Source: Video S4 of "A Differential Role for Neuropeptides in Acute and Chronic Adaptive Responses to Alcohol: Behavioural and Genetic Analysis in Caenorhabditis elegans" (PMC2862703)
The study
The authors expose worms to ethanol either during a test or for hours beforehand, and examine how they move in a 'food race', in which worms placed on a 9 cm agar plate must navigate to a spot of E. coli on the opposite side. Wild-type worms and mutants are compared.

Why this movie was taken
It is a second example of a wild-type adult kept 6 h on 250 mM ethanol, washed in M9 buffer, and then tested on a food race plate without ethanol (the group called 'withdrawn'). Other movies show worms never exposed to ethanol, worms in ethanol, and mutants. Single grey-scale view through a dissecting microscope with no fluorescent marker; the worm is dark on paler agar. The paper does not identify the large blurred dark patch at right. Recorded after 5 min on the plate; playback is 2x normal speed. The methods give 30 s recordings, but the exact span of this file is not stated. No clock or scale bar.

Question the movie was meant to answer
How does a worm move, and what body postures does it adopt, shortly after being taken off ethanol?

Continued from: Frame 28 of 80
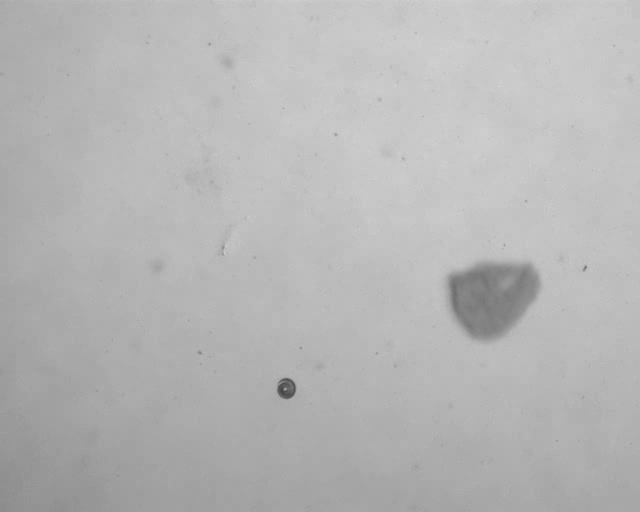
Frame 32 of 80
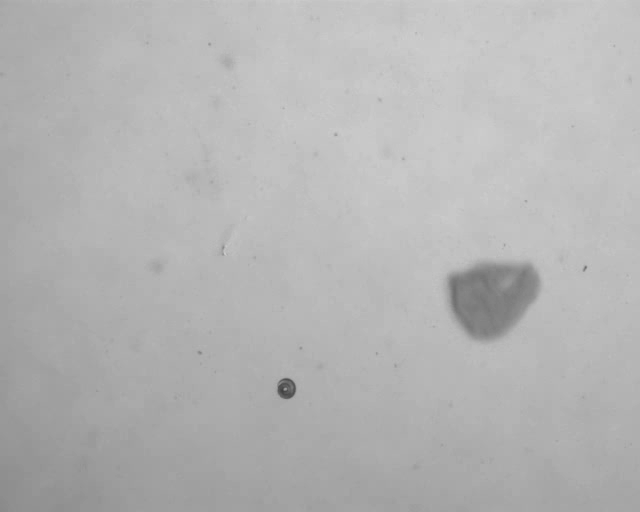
The worm remains locked in its spiral, with no visible wave, head probing or uncoiling throughout the interval. The coil keeps its place and outline, and the small central opening persists. The hold has now lasted longer than the winding took, so this is a sustained posture rather than the brief turning point of a normal omega turn.

The alternation between dorsal and ventral muscle has therefore either stopped or become too weak to move the body. Steady contraction of the inner muscles probably opposes the cuticle's tendency to straighten. With no counter-bend, stretch feedback may also keep reporting the same one-sided curvature and help sustain it. Adhesion by the water film between turns could give the same stillness with less muscle effort, and these frames cannot separate the two.

The longer hold fits poor bend termination, possibly from withdrawal, but how the worm will escape remains open.

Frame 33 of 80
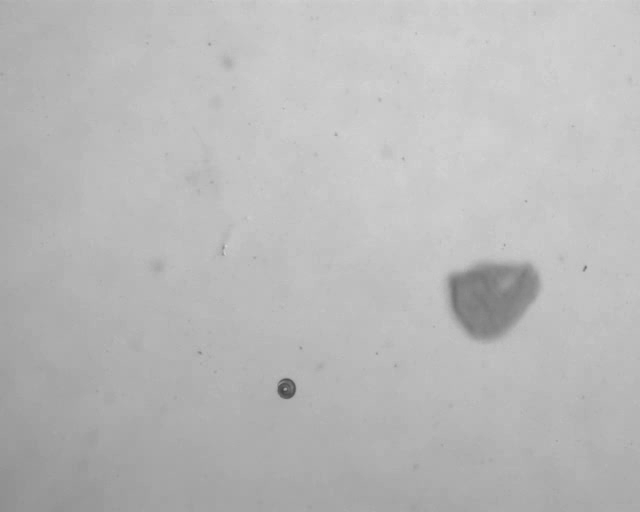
The worm did not visibly change: it stays wound in the same spiral, in the same place, with the small central opening intact and neither head nor tail emerging. The opening has not widened, so the coil shows no sign of slow elastic unwinding. That fits the inner body wall muscles still holding tension against the springy cuticle, although the water film between turns could also be holding it.

The hold extends the case for a failure to end the bend, possibly linked to withdrawal, but it adds no new evidence on the cause or on which motor program will free the animal.

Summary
C. elegans crawls by passing alternating dorsal and ventral bends along a pressurised, springy body. Cholinergic motor neurons contract one side, GABA neurons relax the other, and stretch feedback hands the bend on. The file has no clock, so times are frame numbers. In frames 1–9 the worm crept forward with deep head swings, sliding along its path by only about a third of a body length. At frame 10 it switched to backing, tail leading, and by frames 11–14 it retreated two to three times faster, with regular waves and little slip. By frames 15–16 its tail had closed a loop, and by frame 20 the tail had led it out with a counter-bend, like an omega turn run in reverse. By frame 24 it was backing into a second coil to the same side of the body. The head slid in by frame 25 and the spiral then lay almost motionless to frame 56. Inner-side muscle contraction probably held it, perhaps with help from the water film. Beyond the step-by-step notes, the tail pushed out from inside the coil at frame 57, still in the backward direction. Around frames 61–62 the worm switched to forward, its head swept across the tail in an omega-like loop, and from frame 67 to 80 it crawled away head-first.

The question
Partly. This withdrawn worm can still crawl with coordinated waves in both directions (frames 11–14 and 67–80), but its bends are deep (frames 1 and 6), it gains little ground early on, and it repeatedly curls onto itself. It backs through a loop (frames 15–20), winds into a tight spiral and stays there for about 30 frames (25–56), then escapes and turns. The ethanol-naive worm filmed in the same study crawls with total bending along the body of about 205 degrees in steady forward travel; this worm shows about 235–400 in frames 1–9, and its companion withdrawn worm is also deeply bent and loops twice. That fits withdrawal exaggerating body bends and turns. One worm per movie cannot show how common the spiral is, or that withdrawal causes it. The companion's two loops are head-led and brief, so the long tail-led spiral may be peculiar to this animal.

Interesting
First, both loops during backing had the same sense, while tail bends to the other side did not close into loops. This suggests a one-sided fault in ending posterior bends, rather than a general one. The later head-led loop bent to the opposite side; if that was a typical ventral omega turn, the tail coils were dorsal. I am confident of the senses, but not of which side is ventral. Vulva position at higher magnification, across many worms, would test this.

Second, the worm made low-slip waves shortly before locking and again after escape. The wave circuit may be intact while switching between sides, or from backward to forward, fails intermittently. I am fairly sure of the sequence but not the cause. Calcium imaging of A-type and GABA motor neurons and of dorsal and ventral muscle during coiling would help.

Third, the spiral did not slowly loosen, and escape was abrupt and tail-first. That suggests active contraction and a backward program that resumed rather than one that had been replaced, although water-film adhesion could give the same stillness; my confidence is low. Optogenetically silencing muscle or cholinergic motor neurons, or adding buffer to remove the film's hold, should separate them: an actively held coil should open on silencing, an adhesion-held one on flooding.

